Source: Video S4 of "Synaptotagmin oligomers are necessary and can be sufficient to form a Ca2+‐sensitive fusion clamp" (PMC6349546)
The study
The authors use a cell-free system of purified SNARE proteins and the calcium sensor Synaptotagmin1 (Syt1). Small artificial vesicles, standing in for synaptic vesicles, are added above a lipid bilayer that spans 5 µm holes in a chip and contains t-SNAREs. Single vesicles are followed by confocal microscopy from below to test what Syt1 and its oligomers do.

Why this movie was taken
It is one of two movies of vesicles carrying the v-SNARE VAMP2 and Syt1 with the F349A mutation, which destabilises Syt1 ring-like oligomers; companion movies show vesicles with VAMP2 only or with wild-type Syt1. It goes with a figure following single vesicles before any calcium is added. The red signal should be the lipid dye ATTO647N-PE in the vesicle membrane; the bilayer carries a different dye (NBD). A docked vesicle appears as a discrete spot. Single small field, 37 °C. The methods give 147 ms between frames, but no clock or scale bar is printed.

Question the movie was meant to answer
How does a vesicle with mutant Syt1 behave at the bilayer without calcium, in position and in fluorescence over time?

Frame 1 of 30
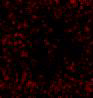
The system is a stripped-down synapse: a suspended bilayer carrying t-SNAREs plays the presynaptic membrane, and small vesicles carrying VAMP2 and Syt1 play the synaptic vesicles. In neurons and in related reconstitutions, Syt1's C2 domains grip acidic lipids and t-SNAREs, bringing the vesicle close enough for VAMP2 to begin zippering with the t-SNAREs. That zippering can drive fusion by itself, so something must hold it back until calcium arrives. One proposal is that Syt1 assembles into rings beneath the vesicle that act as a spacer or clamp. F349A weakens those rings while, in other work, largely sparing the single molecule's calcium and membrane binding, so this vesicle tests whether oligomers are needed for restraint.

No vesicle has convincingly docked yet. ATTO647N-PE gives only weak, scattered speckle, with no compact spot standing above it, and the middle of the field is nearly empty; I would guess this is the free-standing membrane over a hole, but its edge is not resolved. The faint flecks could be noise or vesicles passing out of focus. A docked vesicle could then stay fixed, wander while tethered, or fuse, in which case its lipid dye should spread into the bilayer and the spot should fade.

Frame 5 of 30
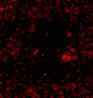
A vesicle has probably just reached the bilayer. ATTO647N-PE forms a patch brighter than the surrounding speckle where there was nothing comparable one frame earlier, so it entered the focal plane within about 150 ms. That suits a vesicle diffusing in from solution, whereas dye already in the bilayer would not suddenly concentrate. Averaging the vesicle-free frames so far shows the dark central area as a round disc, presumably the 5 µm hole, and the patch lies inside it, about 1.4 µm from the centre. It is therefore over free-standing membrane rather than on the rim.

The vesicle's first hold would probably be Syt1's basic C2B surface on acidic lipids, with VAMP2 beginning to engage t-SNAREs. F349A should leave these contacts largely intact, since it targets ring assembly, so capture itself need not fail. The patch is elongated, perhaps because the vesicle is still moving during the scan, though compression could also stretch it.

One frame cannot separate capture from a fly-by: a free vesicle of this size could travel a couple of micrometres between frames. A weaker fleck on the opposite side two frames earlier vanished at once. Docking requires the signal to persist; nothing yet indicates fusion.

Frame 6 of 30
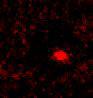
The vesicle now looks captured. ATTO647N-PE has gone from a faint, stretched patch to a compact, much brighter spot about 0.6 µm away, as expected when the vesicle settles from solution onto the bilayer and its whole dye load stays in the focal plane during the scan. A freely diffusing vesicle would more likely have left or blurred, so a fly-by is now less likely, though two frames cannot exclude a second vesicle arriving nearby.

That shift, more than half the spot's visible width, was toward the middle of the hole. The vesicle may have completed its landing there, or it may already be tethered and sliding, since its lipid and t-SNARE partners can themselves diffuse in a fluid membrane. Later positions should separate these.

Fusion is not evident: dequenching could briefly brighten the dye, but the lipid should then spread and fade. Capture apparently does not need stable Syt1 rings; whether restraint does remains open.

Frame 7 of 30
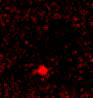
The vesicle is probably tethered to the bilayer but not anchored in place. Its ATTO647N-PE spot has jumped about 2 µm in one interval, roughly two of its visible widths, taking it across the hole to about half a micrometre from the rim. It stays compact and keeps most of its brightness. This favours the sliding suggested in the last note over simple completion of landing.

Two micrometres in about 150 ms is a long step for a vesicle held by contacts that move with it. It is still possible, because t-SNAREs and acidic lipids diffuse by micrometres per second in a fluid, unsupported bilayer, and Syt1 or VAMP2 could drag along with them. Without stable rings, Syt1 may provide too few simultaneous contacts to slow it, though that needs the wild-type comparison.

A step of this size is also what a free vesicle would make, so a brief hop through solution, or one vesicle leaving as another arrives, remains a real alternative; staying in focus is the main point for tethering. The dye has not visibly spread, so nothing indicates fusion.

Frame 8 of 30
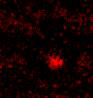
The mutant vesicle is still mobile on the bilayer. Its ATTO647N-PE spot has moved about 1.3 µm, but this time back toward the middle of the hole, ending only about 0.7 µm from where it was two frames earlier. A reversal like this fits a random walk rather than drift in one direction. A vesicle still in focus after two large steps strengthens the case for a moving tether over a landing adjustment. The first steps correspond to roughly 3–5 µm²/s, far too few to fix a diffusion coefficient, but probably still a few-fold slower than free diffusion in solution. In a related suspended-membrane system, syntaxin moves at 2–3 µm²/s and fully mobile docked vesicles at about 0.4 µm²/s [PMC8071798], so this vesicle, if tethered, has very little drag so far.

The spot is now broader and more ragged, with a slightly weaker core, but its total dye signal has not fallen. Motion during the scan could explain this. An early dye escape is possible, but lipid freed by fusion should spread over a micrometre or more within one interval, so most of the dye probably remains in the vesicle. A later frame showing recompaction or fading would decide.

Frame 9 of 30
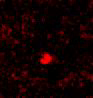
The vesicle has kept its lipid dye and is still wandering over the bilayer. Its ATTO647N-PE spot has tightened again into a compact, evenly bright body with no halo spreading around it. This weakens the early dye escape raised in the last note: lipid released into a fluid bilayer would not regather. The ragged outline was more likely motion during the scan or a brief change in focus. The core may be near display saturation, so a small loss or dequenching could be hidden.

The spot moved a little less than one spot-width, a shorter step than the last. Uneven steps are expected from a random walk, so this alone does not show added contacts or slowing. The mutant Syt1, VAMP2 or both probably still hold the vesicle through partners that drift in the membrane. So far it has stayed unfused for about half a second after arrival, too short to judge whether restraint survives without stable rings.

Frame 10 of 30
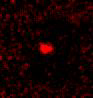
The mutant vesicle is still held at the bilayer, still roaming and still unfused. Its ATTO647N-PE spot has moved a little under one spot-width, about as far as in the previous interval, while staying compact and bright with dark membrane around it. The dye therefore remains concentrated in the vesicle, although near-saturated brightness could hide a small loss.

About 0.7 s of continuous focus strengthens the tethering argument: a free vesicle of typical size would probably diffuse a few micrometres vertically in that time and leave the confocal slice. Continued lateral movement means that no contact made so far has pinned it.

Each independent lipid or t-SNARE partner dragged through the membrane adds friction, so mutant Syt1 and VAMP2 probably make only a few contacts at once. The movement cannot show which protein holds the vesicle, or whether VAMP2 has begun zippering: a partial SNARE complex could drift with it too.

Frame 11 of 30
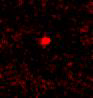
The mutant vesicle is still tethered and unfused, and may be starting to slow. Its ATTO647N-PE spot moved only about half to two-thirds of a spot-width, the shortest step since the vesicle began roaming. If real, slowing would suggest that more VAMP2 or Syt1 molecules have found t-SNAREs or acidic lipids, each adding drag, and would not require Syt1 rings. A random walk often gives one short step, however, so a sustained run of small steps is needed before calling this added contacts.

The dye remains in a bright, compact core. The spot is slightly smaller, with a faint one-sided fringe, but this is within its earlier frame-to-frame variation and is probably scan motion or compression; fused lipid should spread in all directions while the core fades. Hemifusion, which would release only the outer-leaflet dye, is harder to exclude because the core is near saturation, but nothing here specifically supports it.

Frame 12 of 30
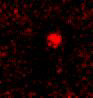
The mutant vesicle is still mobile, so the possible slowing in the last note now looks like one short step of a random walk. Its ATTO647N-PE spot moved about one of its former widths, mostly sideways across the dark central area. The mutant Syt1 and VAMP2 contacts therefore still seem able to drift with lipids or t-SNAREs in the fluid bilayer.

The spot is also clearly larger, with a broad bright core and a ragged edge on one side. Fusion could begin this way if the dye is partly quenched in the vesicle and brightens as it dilutes. However, lipid freed into the bilayer should spread well beyond this within 147 ms and dim the core, which has not happened. Movement during the scan or a shift in focus is more likely, as the similar broadening at frame 8 reversed. Sustained spreading and fading next would favour fusion, whereas recompaction would mean the vesicle remains intact.

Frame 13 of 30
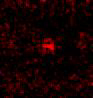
The mutant vesicle looks ragged this frame but has probably kept its dye, about 1.2 s after arrival. Its ATTO647N-PE spot, the largest and brightest yet one frame ago, now has a smaller, broken core with faint patches beside it and has moved about 0.7 µm. If VAMP2 zippering had opened a fusion pore, brightening followed by a break-up and spread is what dequenching and dilution would give, so fusion deserves attention here.

The loss is modest, however. The spot has given up roughly a third of its signal, which only brings it back to the level of frames 7 and 11, and the total dye over the hole is almost unchanged because the faint patches make up most of the difference. Its core is weaker but still far above the surrounding speckle. A vesicle moving while the lines are scanned, or bobbing on a loose tether, would break up its image in the same way.

I therefore favour an intact, moving vesicle. Hemifusion with some dye leaking from the outer leaflet is not excluded. A bright, compact spot returning would argue against fusion.

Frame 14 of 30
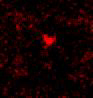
The mutant vesicle is unfused, as its ATTO647N-PE has regathered into a compact, brighter core, which lipid already diluted into a fluid bilayer could not do. The faint patches beside it have largely gone too, so they were more likely speckle or scan blur than released dye.

The ragged frame before this was probably the vesicle moving during the scan, or a brief rise on a loose tether partly out of focus. A flexible link, such as Syt1's long linker to its C2 domains or a barely zippered SNARE pair, would allow the second, but the movie cannot identify it. Its recovery argues against detachment.

The vesicle has also shifted about half a micrometre, so it remains mobile. The spot is smaller than at frame 12 and its outline irregular, but its dye signal is close to that of most earlier frames, so any loss, as in hemifusion, would have to be small. Some restraint has lasted about 1.3 s after arrival.

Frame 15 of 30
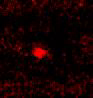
The mutant vesicle is still tethered, mobile and apparently intact about 1.5 s after arrival. Its ATTO647N-PE spot is fuller and more evenly bright than one frame ago, so the raggedness at frame 13 was probably a passing effect of motion or focus. This also weakens the partial dye loss I left open last time, although a small loss could still hide in the near-saturated core. The faint fringe on one side is close to background and need not be released lipid.

The vesicle moved about 1.3 µm, slightly more than one spot-width and among its longer steps, so its contacts have not tightened into an immobile attachment. Mutant Syt1, VAMP2 or both probably still hold the vesicle through a few partners that drift in the fluid bilayer. If SNARE zippering has begun, it has neither pinned the vesicle nor visibly driven fusion, but whether something actively restrains it or zippering is simply slow cannot be told from this vesicle.

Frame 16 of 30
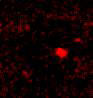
The mutant vesicle is still held at the bilayer but remains highly mobile, about 1.6 s after arrival. Its ATTO647N-PE spot crossed about 1.8 µm of the hole in one interval, nearly two spot-widths and almost as far as its longest step at frame 7. Whatever contacts Syt1 F349A and VAMP2 have made by now have therefore not accumulated into a strong drag. A brief release and recapture could also produce so long a step, but the vesicle is again in focus, which favours a tether drifting with its lipid or t-SNARE partners.

The dye stays compact and bright, and the membrane it left is dark, so it has shed no visible lipid there and fusion is not evident. The slightly smaller outline is within earlier variation. A small, weaker fleck has appeared nearby; it could be noise or a second vesicle passing, and only persistence would suggest docking.

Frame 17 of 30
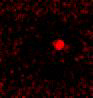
The mutant vesicle remains captured, mobile and apparently unfused about 1.8 s after arrival. Its ATTO647N-PE spot moved roughly 0.65 µm, about a third of the previous step. As at frame 11, one shorter step does not show that more SNARE or Syt1 contacts have formed, because step lengths have varied throughout without a sustained decline. The fluid bilayer probably still lets the vesicle's few partners drift with it.

The spot is now round and evenly bright, so the vesicle has kept most of its dye. A faint patch beside it is much weaker, one-sided and no stronger than speckle elsewhere, so it does not indicate lipid spreading from a fusion site. The bright core could still hide a small loss.

The nearby fleck from the last frame has gone from its place, so it was noise or a passing vesicle rather than a stably docked one.

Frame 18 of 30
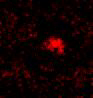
The mutant vesicle's dye signal has swelled about 1.9 s after arrival, which could be the start of fusion but does not yet show it. The ATTO647N-PE spot, round and even one frame ago, keeps a core about as bright as before and gains a wide, uneven fringe. It is the broadest of the movie so far and its total signal has risen by roughly 40%, while its centre moved only about 0.3 µm, the shortest step yet. In this kind of assay a burst of fluorescence followed by a rapid fall marks fusion, as the dye dequenches and then spreads away [PMC7220375]. If VAMP2 zippering had just opened a fusion pore or a hemifusion connection, a frame like this is what I would expect.

The fringe is patchy, though, with a dark notch on one side, and rapid jiggling on a loose tether while the lines are scanned could produce the same ragged shape. The vesicle also brightened and broadened at frame 12 and then regathered, so one swollen frame is not decisive. The saturated core can hide changes in either direction. A fall in core brightness without recompaction would shift the balance toward calcium-independent fusion.

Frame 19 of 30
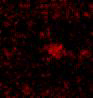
The mutant vesicle may now be losing its lipid dye to the bilayer, about 2.1 s after arrival and without added calcium. The saturated ATTO647N-PE core has gone: the peak has dropped by more than a third, below any frame since capture, leaving a dim, grainy patch still about as wide as a full vesicle spot. This follows directly on the swollen, brightest frame, so the order of burst and then fall fits fusion, or hemifusion releasing only outer-leaflet dye. VAMP2 zippering could drive either one if Syt1 F349A restrains it poorly.

The total dye signal over the hole has fallen much less than the peak and is still near its highest, so most of the dye is probably spread more widely in the membrane rather than gone from focus. That favours release over a vesicle simply lifting away. The case is incomplete, however. The surrounding membrane is only slightly brighter than usual, speckle outside the hole varies just as much from frame to frame, and the patch has also moved about half a micrometre, so defocus could contribute. Disappearance within a frame or two would fit fusion or detachment; a bright, compact spot returning would again mean an intact vesicle.

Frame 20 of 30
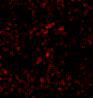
The mutant vesicle has probably fused about 2.2 s after arrival, without added calcium. The compact ATTO647N-PE patch has gone, and the free-standing membrane across the hole is hazier instead: its mean signal is about twice its usual vesicle-free level and, unusually, as bright as the area outside the hole. The haze reaches well beyond the vesicle's last position, mostly over one half of the hole, and together it amounts to roughly the dye signal of one vesicle. Lipid passing through a VAMP2–t-SNARE fusion pore could spread over a micrometre or more of fluid bilayer within 147 ms, so a thin, wide haze rather than a sharp halo is what this frame rate would catch. Hemifusion alone fits less well, because inner-leaflet dye should leave a dimmer spot.

A snapped tether would also let the vesicle leave focus, but it should not brighten the membrane it leaves behind, unless a fast-moving, defocused vesicle smeared its signal over the scan. The haze is faint, uneven and present in a single frame, so confidence is moderate. If this is fusion, Syt1 F349A delayed it by seconds at most, consistent with stable rings being needed for a lasting clamp. A bright spot returning would reopen the question.

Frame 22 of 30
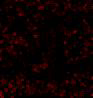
The vesicle has not come back, so its loss is lasting. I still favour calcium-independent fusion about 2 s after arrival. The haze over the hole at frame 20 had fallen almost to its usual level one interval later, and the hole is now as dark as before the vesicle landed. A vesicle's worth of ATTO647N-PE that thins out over the membrane and is gone within about 0.3 s suits lipid leaving the fusion site and diffusing through the fluid bilayer, probably on past the rim into the membrane on the chip, where it could not be followed. The vesicle was last seen within about half a micrometre of the centre of the hole, so it did not simply wander over the rim. The remaining weak patch matches speckle elsewhere and need not be dye.

Detachment is not excluded, because the spread was caught faintly and in only one frame, with no expanding ring followed over time. If fusion did occur, VAMP2 zippering probably outran whatever restraint Syt1 F349A provided, but a role for rings needs the wild-type and VAMP2-only comparisons.

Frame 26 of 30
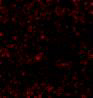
The mutant vesicle stays gone: about 0.9 s after its spot collapsed, no bright, compact ATTO647N-PE body has returned. The ragged frame 13 recovered within one interval, so a brief excursion on an intact tether is now very unlikely. That leaves fusion or lasting detachment, and the added frames hardly separate them.

Fusion easily explains the darkness. Spread over a free 5 µm bilayer, one vesicle's dye would be diluted some fifty-fold compared with its diffraction-blurred spot, leaving only a faint haze, and further spread into membrane beyond the rim would sink it into the background. A freed vesicle diffusing away would look just as dark.

The weak flecks near the centre come and go, and none approaches the docked vesicle's brightness, so no second capture is evident. I still favour calcium-independent fusion, because of the burst, the fall and the brief haze at frames 18–20 rather than this later absence. Syt1 F349A and VAMP2 supported a mobile hold of about two seconds, but not a lasting one.

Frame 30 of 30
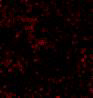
The bilayer shows no sign of a held vesicle as the movie ends, about 1.5 s after the spot collapsed. ATTO647N-PE gives only weak patches that change place from one interval to the next, including a brighter one outside the hole that vanished at once, so none shows a second capture or the first vesicle's return. None of these later patches raises the hole as a whole the way frame 20 did, so that brief haze stands apart from ordinary speckle.

Calcium-independent fusion remains my preference, resting on the sequence at the end of the hold: a swollen, brightest frame, a dim but still wide patch, then a haze over the hole holding about one vesicle's dye. Detachment is still possible.

Overall, Syt1 F349A and VAMP2 captured this vesicle, left it mobile, with steps of 0.3–2 µm, and held it for about two seconds. If it fused, VAMP2–t-SNARE zippering probably went to completion because Syt1 without stable rings could not clamp it. One vesicle cannot establish that, but it fits other work with low VAMP2 copy number, in which about 60% of F349A vesicles were still unfused after 2 s, against about 95% with wild-type Syt1 and 17% with VAMP2 alone [PMC7220375].

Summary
This cell-free synapse reduces release to vesicles with VAMP2 and Syt1 F349A above a fluid t-SNARE bilayer. From other work, Syt1 grips acidic lipids and t-SNAREs, VAMP2 zippering drives fusion, and Syt1 rings may restrain it; F349A weakens those rings.

The membrane held no evident vesicle for the first 0.4 s or so. One vesicle arrived at about 0.6 s (frame 5), over the free-standing membrane, and was captured by 0.7 s. It then roamed the hole in steps of 0.3 to 2 µm, keeping most of its ATTO647N-PE. Its image broke up at 1.8 s (frame 13) but regathered one frame later with little dye lost. At 2.5 s (frame 18) it swelled to its broadest and brightest, at 2.6 s (frame 19) its core dimmed by more than a third while still wide, and by 2.8 s (frame 20) no vesicle remained, only a faint haze over the hole that was nearly gone one frame later. Nothing returned by the end, at 4.3 s. The vesicle probably fused without calcium, but detachment is not excluded.

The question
The movie answers this largely, for one vesicle. In position, without calcium, the mutant vesicle was captured but not immobilised, and it moved over the free-standing bilayer until it was lost (frames 6–19). In fluorescence, it stayed compact and bright for most of about two seconds, apart from reversible changes in shape (frames 8, 12–13), then swelled, dimmed and disappeared for good (frames 18–20). Fusion is favoured because the membrane signal over the hole roughly doubled at frame 20, by about the dye of one vesicle, before fading. That haze is faint, uneven and seen in one frame, and no expanding ring was followed. In the companion movies, the vesicle with VAMP2 only was visible for about 0.5 s, whereas the vesicle with wild-type Syt1 stayed in nearly the same place for minutes; the other F349A movie is labelled as the clamped fraction, so this vesicle represents only one of two outcomes. Single examples cannot show that ring loss caused either the mobility or the short dwell. Other work with many vesicles does find that F349A removes most of the clamp, with about 85% fusing spontaneously at low VAMP2 copy number [PMC7220375].

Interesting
1. The captured vesicle never settled. Taking the dark disc as the 5 µm hole, it diffused at very roughly 1.8 µm²/s, close to the 2–3 µm²/s of syntaxin and faster than the 0.4 µm²/s of mobile docked vesicles in a related suspended-membrane system [PMC8071798]. This suggests very few membrane partners at once, or occasional hops through solution during its two longest steps (frames 7 and 16). Confidence is moderate for the mobility, low for the cause. Tracking many vesicles while varying t-SNARE and acidic-lipid density would test it.

2. The vesicle brightened and broadened at frame 12, broke up at frame 13, then recovered. It may have bobbed on a loose tether, such as Syt1's linker; motion during the scan could look the same. Confidence is low. Faster TIRF imaging, with its steep height dependence, and Syt1 with a shortened linker would test it.

3. The final loss took two intervals, although freed lipid should disperse within about one. Swelling, then dimming, then haze could reflect hemifusion before full fusion, a narrow pore that opened slowly, or a scan that caught the pore opening. Confidence is low, because noise and near-saturation hide small changes. Pairing the lipid dye with a content dye, and blocking zippering with soluble VAMP2 fragments after docking, would separate these.

